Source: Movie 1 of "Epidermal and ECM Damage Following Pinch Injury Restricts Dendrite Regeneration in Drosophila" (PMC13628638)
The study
The authors injure dendrites of body-wall sensory neurons in living third-instar Drosophila larvae, either by pinching the body wall with forceps or by cutting dendrites with a two-photon laser. They then image the neurons and neighbouring tissues over the following days.

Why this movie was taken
It demonstrates the pinch technique itself. A larva about 96 h after egg lay, anaesthetised with isoflurane, is handled on an agarose pad under a light dissecting microscope. In the protocol, the larva is rolled about 45° to expose the right half of its dorsal side, and blunted #5 forceps are used with the sides of the tines, not the tips. One tine is aligned with the anterior side of abdominal hemisegment 4, the other with the posterior side of hemisegment 5. Single view, ordinary light, no fluorescent marker. The genotype of this larva, frame interval and scale are not given.

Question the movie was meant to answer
How are the larva and forceps positioned and moved during the procedure, and what happens to the larva's body?

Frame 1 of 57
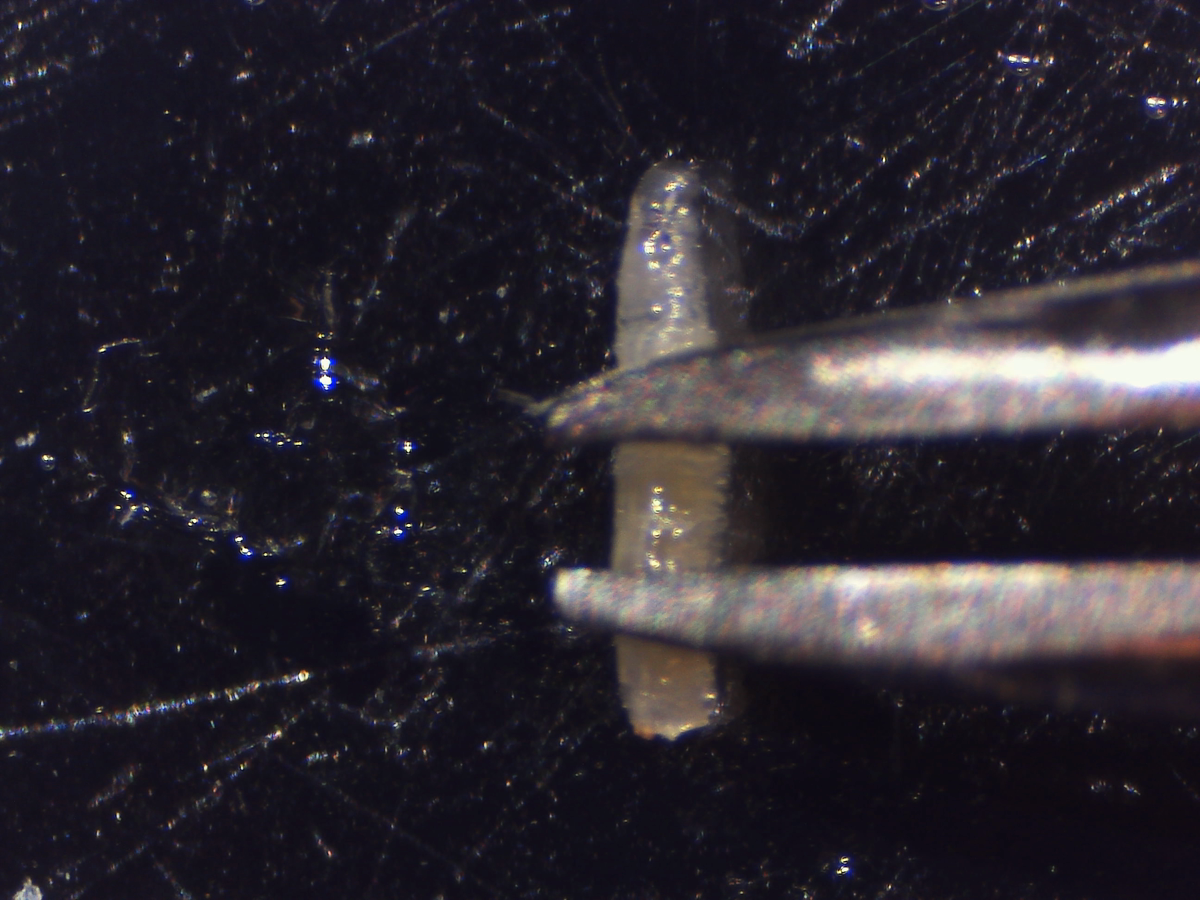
The third-instar larva is a fluid-filled tube: a flexible cuticle secreted by a single epidermal layer, with segmental muscles beneath and haemolymph pressure keeping the whole body firm. Sensory neurons lie just under that epidermis, and the dendrites of the branching (da) types spread almost flat against it, partly wrapped by epidermal cells. Because the layers are so closely apposed, squeezing a fold of body wall should load the epidermis, dendrites and perhaps muscle together, whereas a two-photon cut can target a dendrite with far less surrounding damage. That contrast is presumably why the pinch is useful; neurons and individual cells cannot be resolved here.

At this moment the larva appears uninjured and unloaded. It lies straight and extended, its flanks nearly parallel between the open tines with no fold or constriction, as expected if isoflurane has stopped muscle-driven crawling, although one frame cannot prove immobility. The narrower end is probably the head, and the blunt end, with its brownish spots, probably carries the posterior spiracles. The sides of the tines cross the body over the middle and rear of the trunk, still spanning a long stretch of it. The A4 and A5 borders cannot be read directly, so their exact alignment rests on the protocol.

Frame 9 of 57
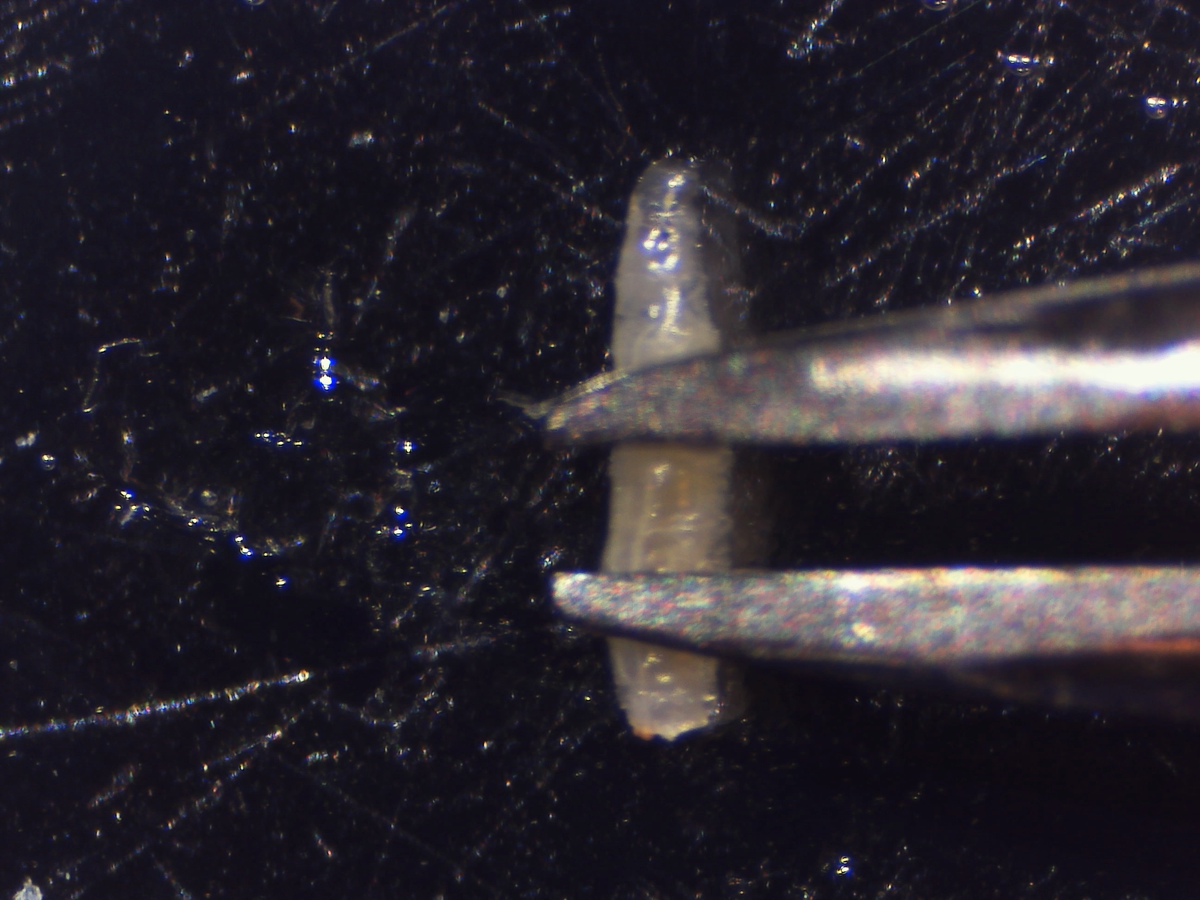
The body wall is now taking its first load, pressed down rather than pinched. The anterior tine edges rearward, then the posterior tine forward, and both return, so the gap dips by only a few percent and ends unchanged. The trunk between them widens by about 5%, mostly in the second half of the interval, with its flank bulging next to the posterior tine.

Haemolymph is nearly incompressible, so pressing on the tube should push fluid and soft organs sideways and along the body. The cuticle fits this: many small glints merge or vanish, as if fine wrinkles were being stretched smooth, though slight tilting could contribute. Through the smoother cuticle of the trunk a pale lengthwise tube with cross-branches now shows clearly, almost certainly a dorsal tracheal trunk. It lies well toward one flank instead of beside the midline of the view, so the larva is rolled as the protocol describes, bringing the dorsal side opposite that flank up between the tines.

The head and tail stay in place, so I see no crawling or escape bending, consistent with anaesthesia. No fold is trapped yet, so the dendrites are probably only slightly strained.

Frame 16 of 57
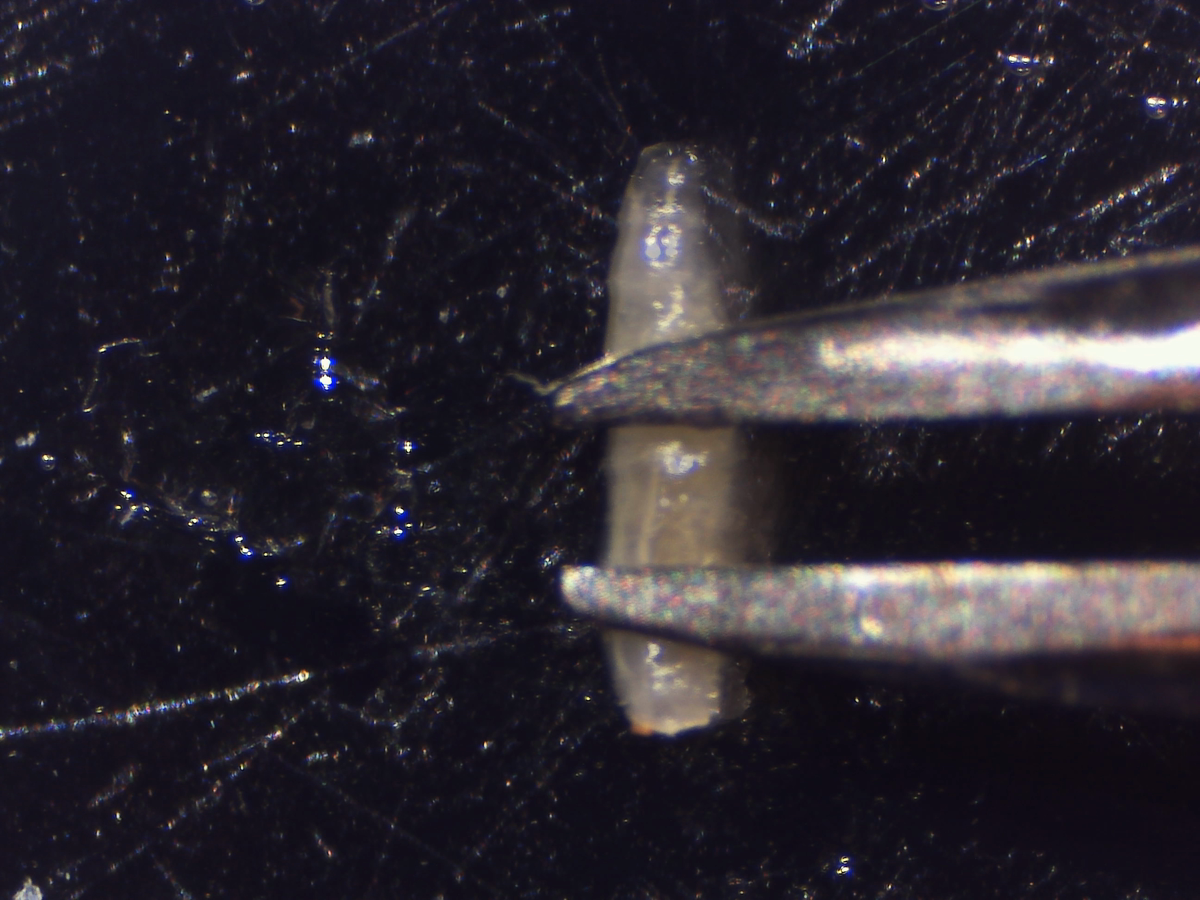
The larva is now being pressed harder, and its body is responding as a pressurised tube. The anterior tine first shifts quickly a short way toward the presumed head, slightly widening the gap. The swelling comes later, mostly near the end of the interval. The trunk between the tines broadens and its fine glints merge into one broad patch, as expected if the cuticle is doming up and its wrinkles are being smoothed, though slight defocus contributes.

The front of the body also widens, and its tip becomes blunter and reaches slightly farther forward, while the rear end stays put. Haemolymph and soft organs displaced from under the tines have probably inflated the unpressed regions. A weak muscle contraction could contribute, but I see no bending or crawling.

The tines have not closed, so this is still pressing that raises body wall between them, probably preparing the fold. Epidermis and dendrites there are probably being stretched, with no visible rupture or leak.

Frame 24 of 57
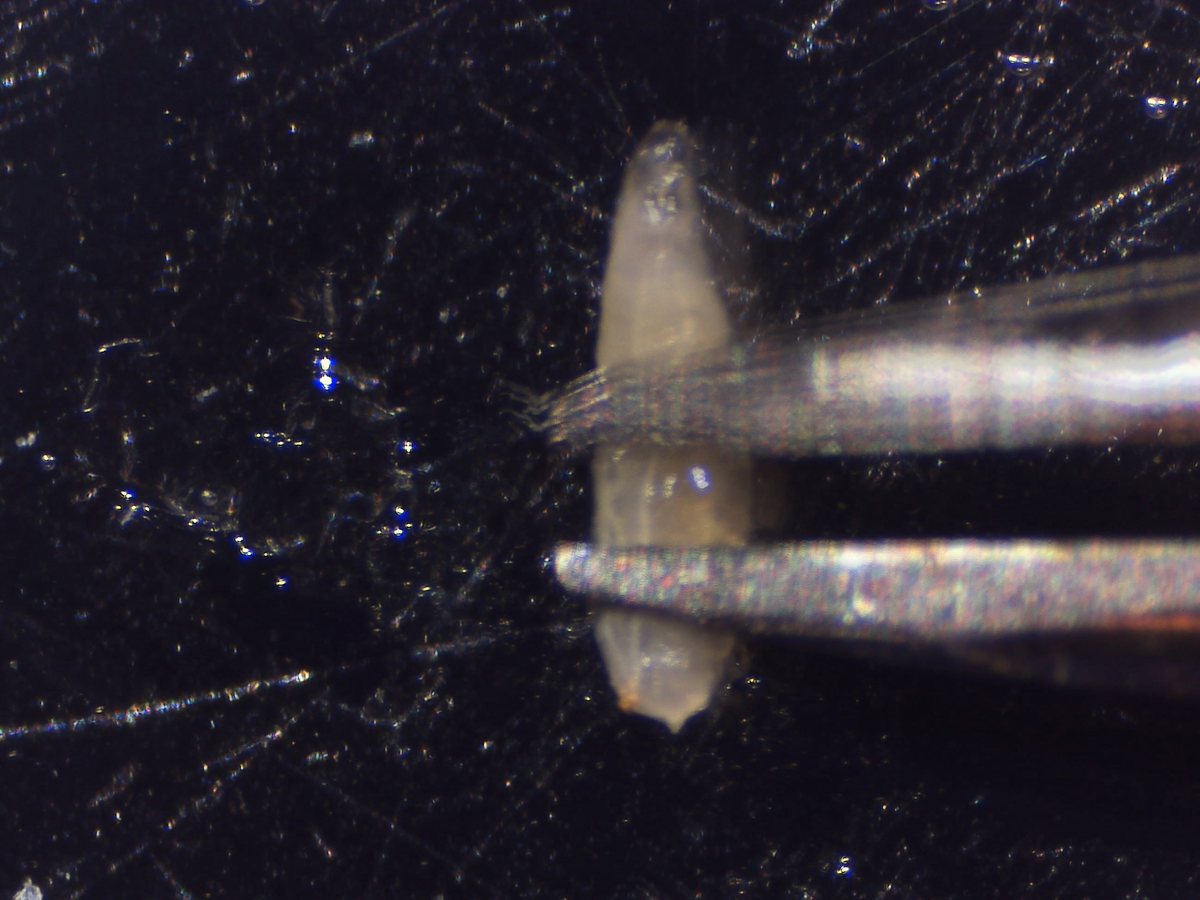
The pinch itself has now begun: the tines are closing along the body axis, and the trapped trunk is being shortened and squeezed outward. The posterior tine moves forward first, then the anterior tine sweeps back and is still blurred by motion. Together they narrow the gap by about a third, and the trunk between them broadens by about a tenth.

The free ends respond mostly late, as the anterior tine closes. The front of the body swells next to that tine, its tip pushes forward and tapers, and its glints fade as the cuticle probably tightens. At the rear a small point that was barely visible before now projects. The orange-brown spot, toward which the pale tracheal trunks run, lies to one side of it and is probably a posterior spiracle, so the point is more likely a soft papilla of the tail pushed out by pressure. Changes at both ends fit haemolymph being driven out of the squeezed region better than crawling, though reflex contraction cannot be excluded.

Between the tines, epidermis and dendrites are probably shifting from stretch toward compression and shear. I see no leak, and cell damage cannot be judged here.

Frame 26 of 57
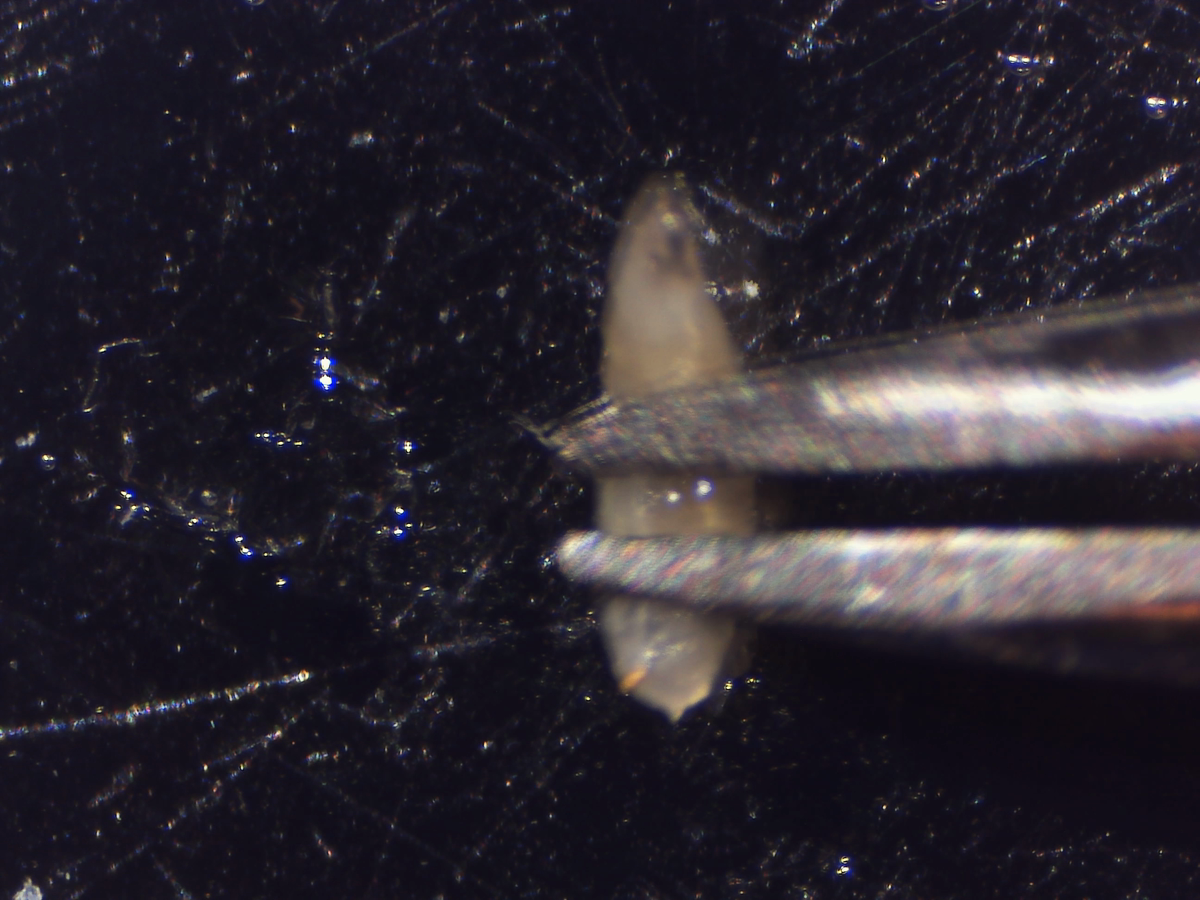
The pinch tightens, and the trapped trunk is shortened further without getting any wider. The anterior tine sweeps back and the posterior tine edges forward, cutting the remaining gap by about a third. Tissue that no longer has room between the tines must therefore be folding out of the plane or squeezing past them, and the body widens just ahead of the anterior tine. Epidermis and dendrites in the gap are probably being folded and compressed together, with no visible tear or leak.

The other new response is at the front: the presumed head reverses its forward extension and draws back farther than the anterior tine moves, so the exposed front shortens and stays broad. The grip on the body wall probably drags it backward, but the extra shortening suggests longitudinal muscle contraction, perhaps residual or evoked by direct compression, or the head tilting out of plane. Dark marks newly visible near the tip, possibly mouthparts, fit either tilt or retraction. Haemolymph displacement alone, favoured earlier, cannot explain this reversal. The rear tip shifts only slightly forward with its tine, and the body neither bends nor rolls away.

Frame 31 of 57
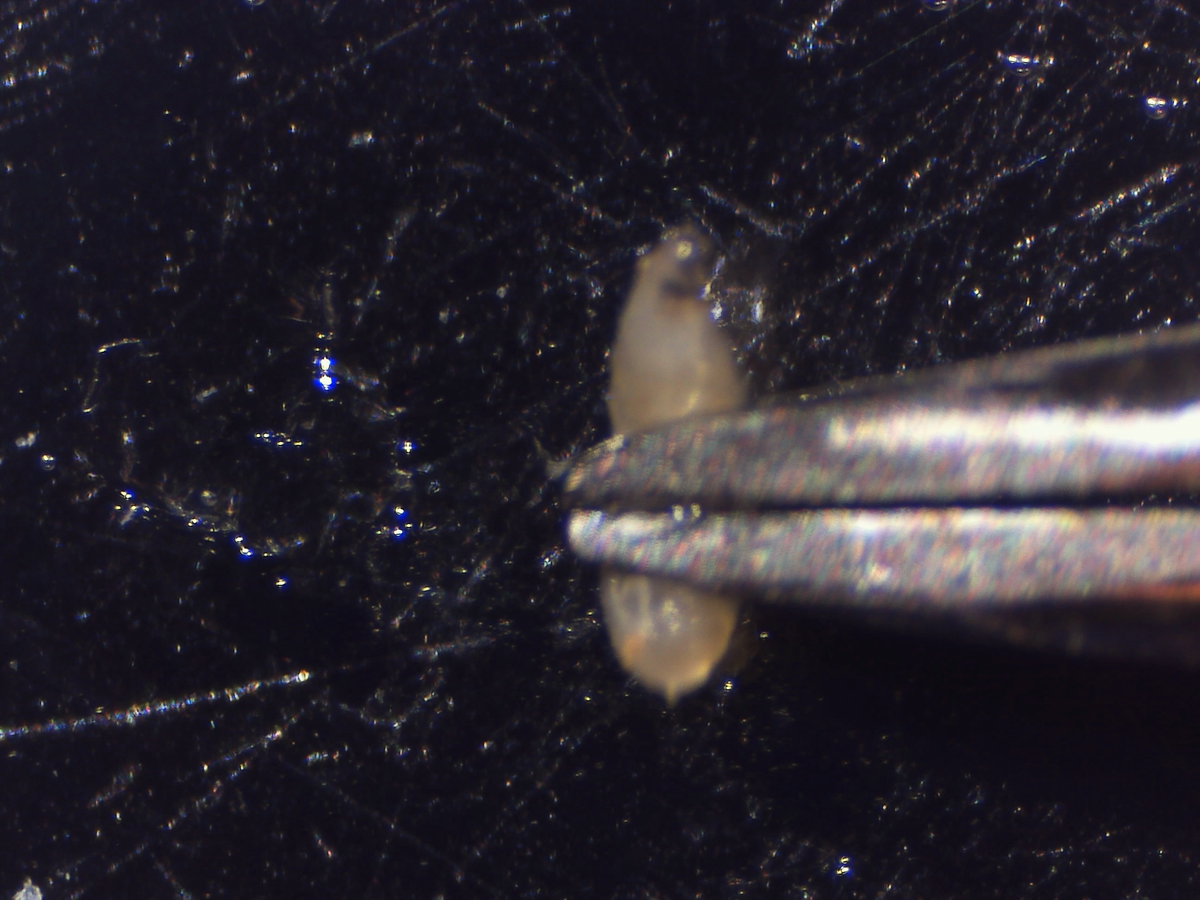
The pinch is now nearly complete: the body wall from the anterior to the posterior tine is gathered into a narrow fold. Both tines first close together, and part of the fold wells up over the inner edge of the posterior tine, its rim showing as a dark curve. The anterior tine then closes most of the remaining gap, leaving a thin slit with a few glints of cuticle. Epidermis, dendrites and perhaps muscle in the fold are probably crushed and sheared together, likely breaking fine dendrite branches, though no cell damage can be seen. The cuticle shows no visible tear or leak. In earlier work, pinching with blunted forceps broke the epidermal sheet but left the cuticle intact, so the larvae did not bleed (PMC6352908).

The rear rounds out from a tapered cone while its tip shifts forward, as expected if trapped haemolymph inflates it while the grip drags it. The front again shortens beyond its tine's movement. Its tip narrows, tilts slightly, and shows clearer dark marks, probably mouthparts. That strengthens the case for head retraction or tilting, but cannot separate muscle contraction from passive pulling. The larva does not roll away.

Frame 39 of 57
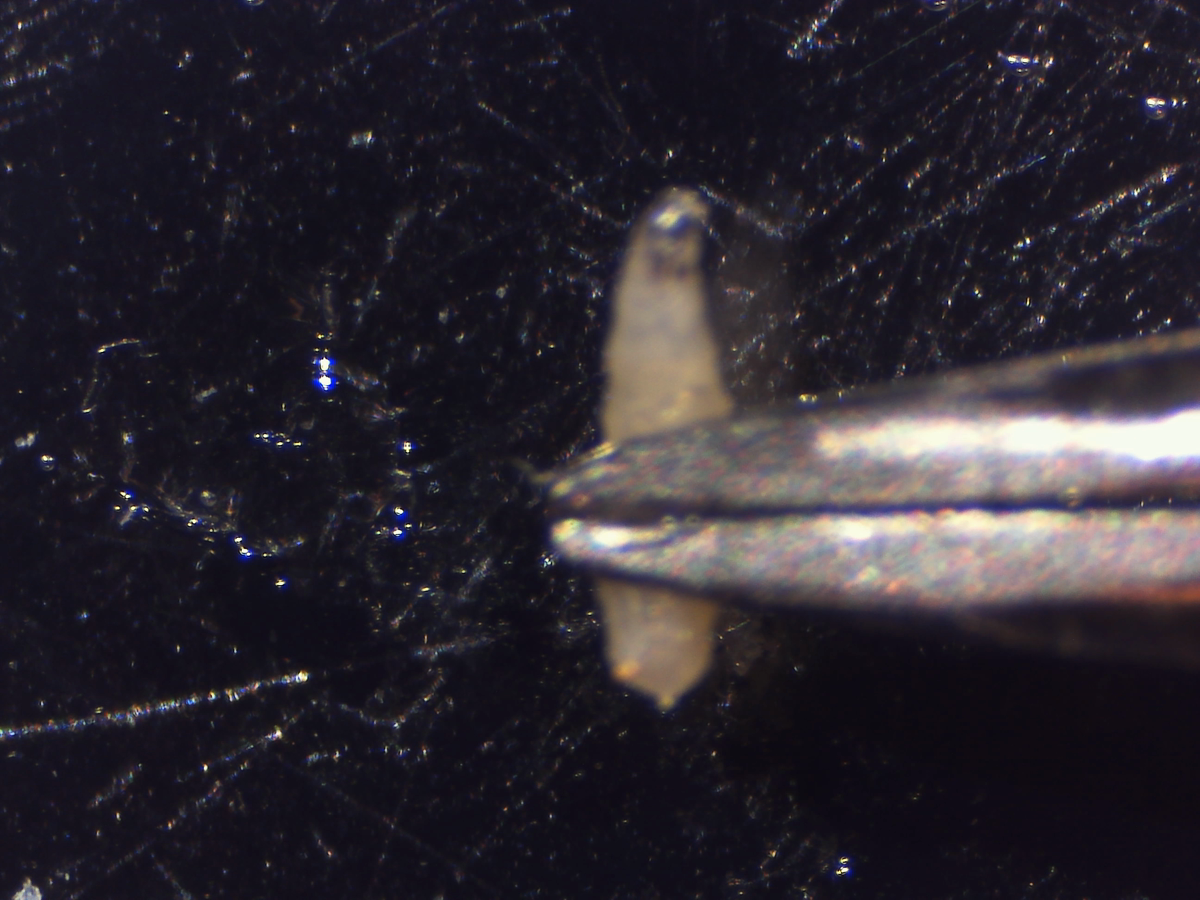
The pinch closes fully and is then held, with the epidermis, dendrites and perhaps muscle clamped in the fold under sustained compression. The cuticle glints in the slit fade, but the rim of the fold stays visible as a glossy lip over the posterior tine; a thin fluid film there could not be told from wet cuticle. The tines shift rearward and then part-way back. The rear tip follows both moves, which supports passive dragging by the grip.

The front does the opposite, stretching forward by roughly a fifth and slimming by about a tenth, close to what a fluid-filled tube of fixed volume would do. Its earlier shortening was therefore reversible, through muscle relaxation, elastic recoil or untilting. The rear narrows more than its slight lengthening can explain, so it was probably also relieved of some flattening against the pad. The larva's outline blurs while the pad stays sharp, and the bright contact marks beside the head fade, which suggests that the gripped larva was partly lifted.

The shape then holds steady through the later part of the interval, with no struggling, visible tear or leak. Dendrite damage is likely but unseen.

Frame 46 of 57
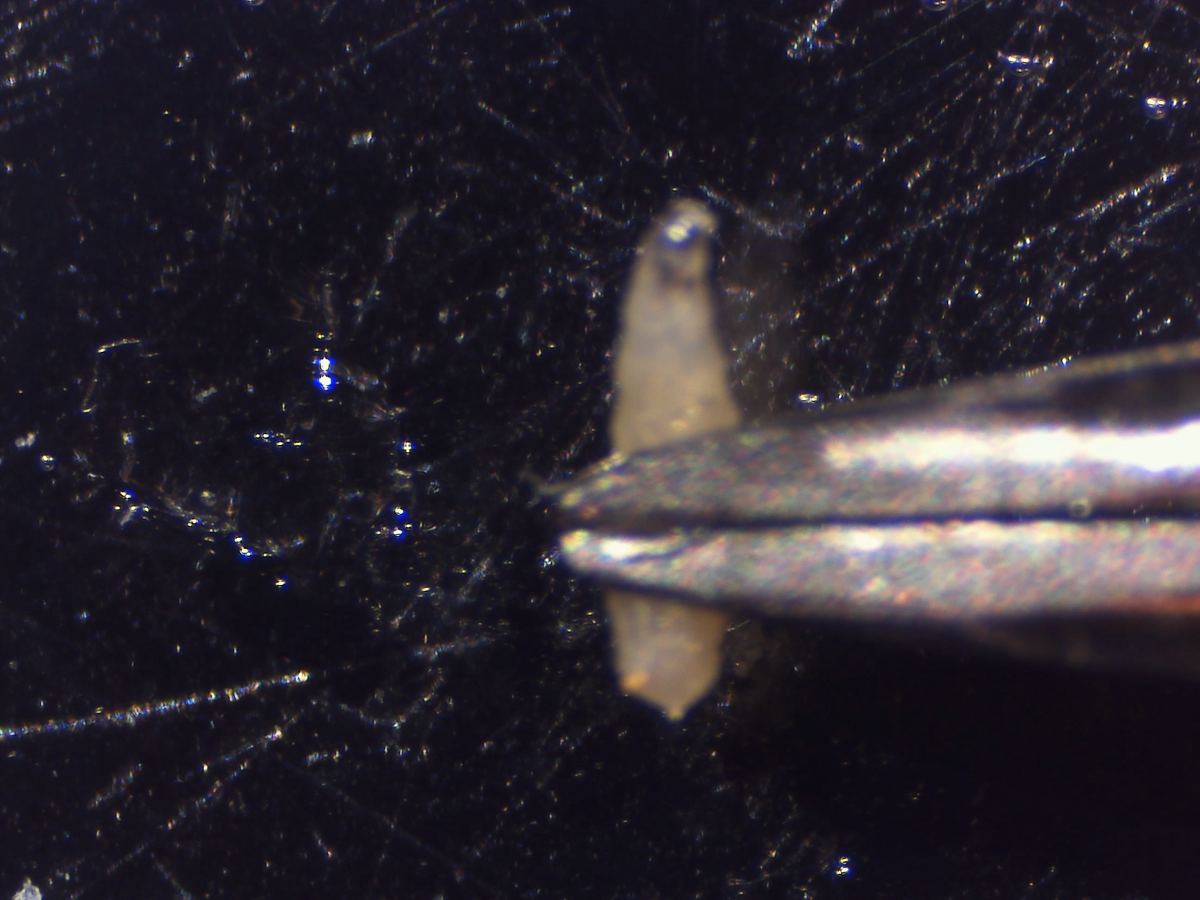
The pinch is held, keeping the epidermis, dendrites and perhaps muscle of the fold under sustained compression. The tines stay shut and show no further closing or release. The only movement is a small wobble of the forceps with a slight net shift rearward and sideways, and the larva travels with it. Head and tail move by about the same amount, with the exposed front keeping its length and the rear its tapered shape.

This near-rigid motion means the body is carried by its clamped fold with little drag from the pad, which supports the idea that it is partly lifted. The glint at the head tip changes slightly, probably from a small tilt.

The lack of renewed shortening, bending or rolling suggests that haemolymph pressure and muscle tension have reached a steady state under anaesthesia. No leak is visible outside the tines, but the crushed cells themselves stay hidden between them.

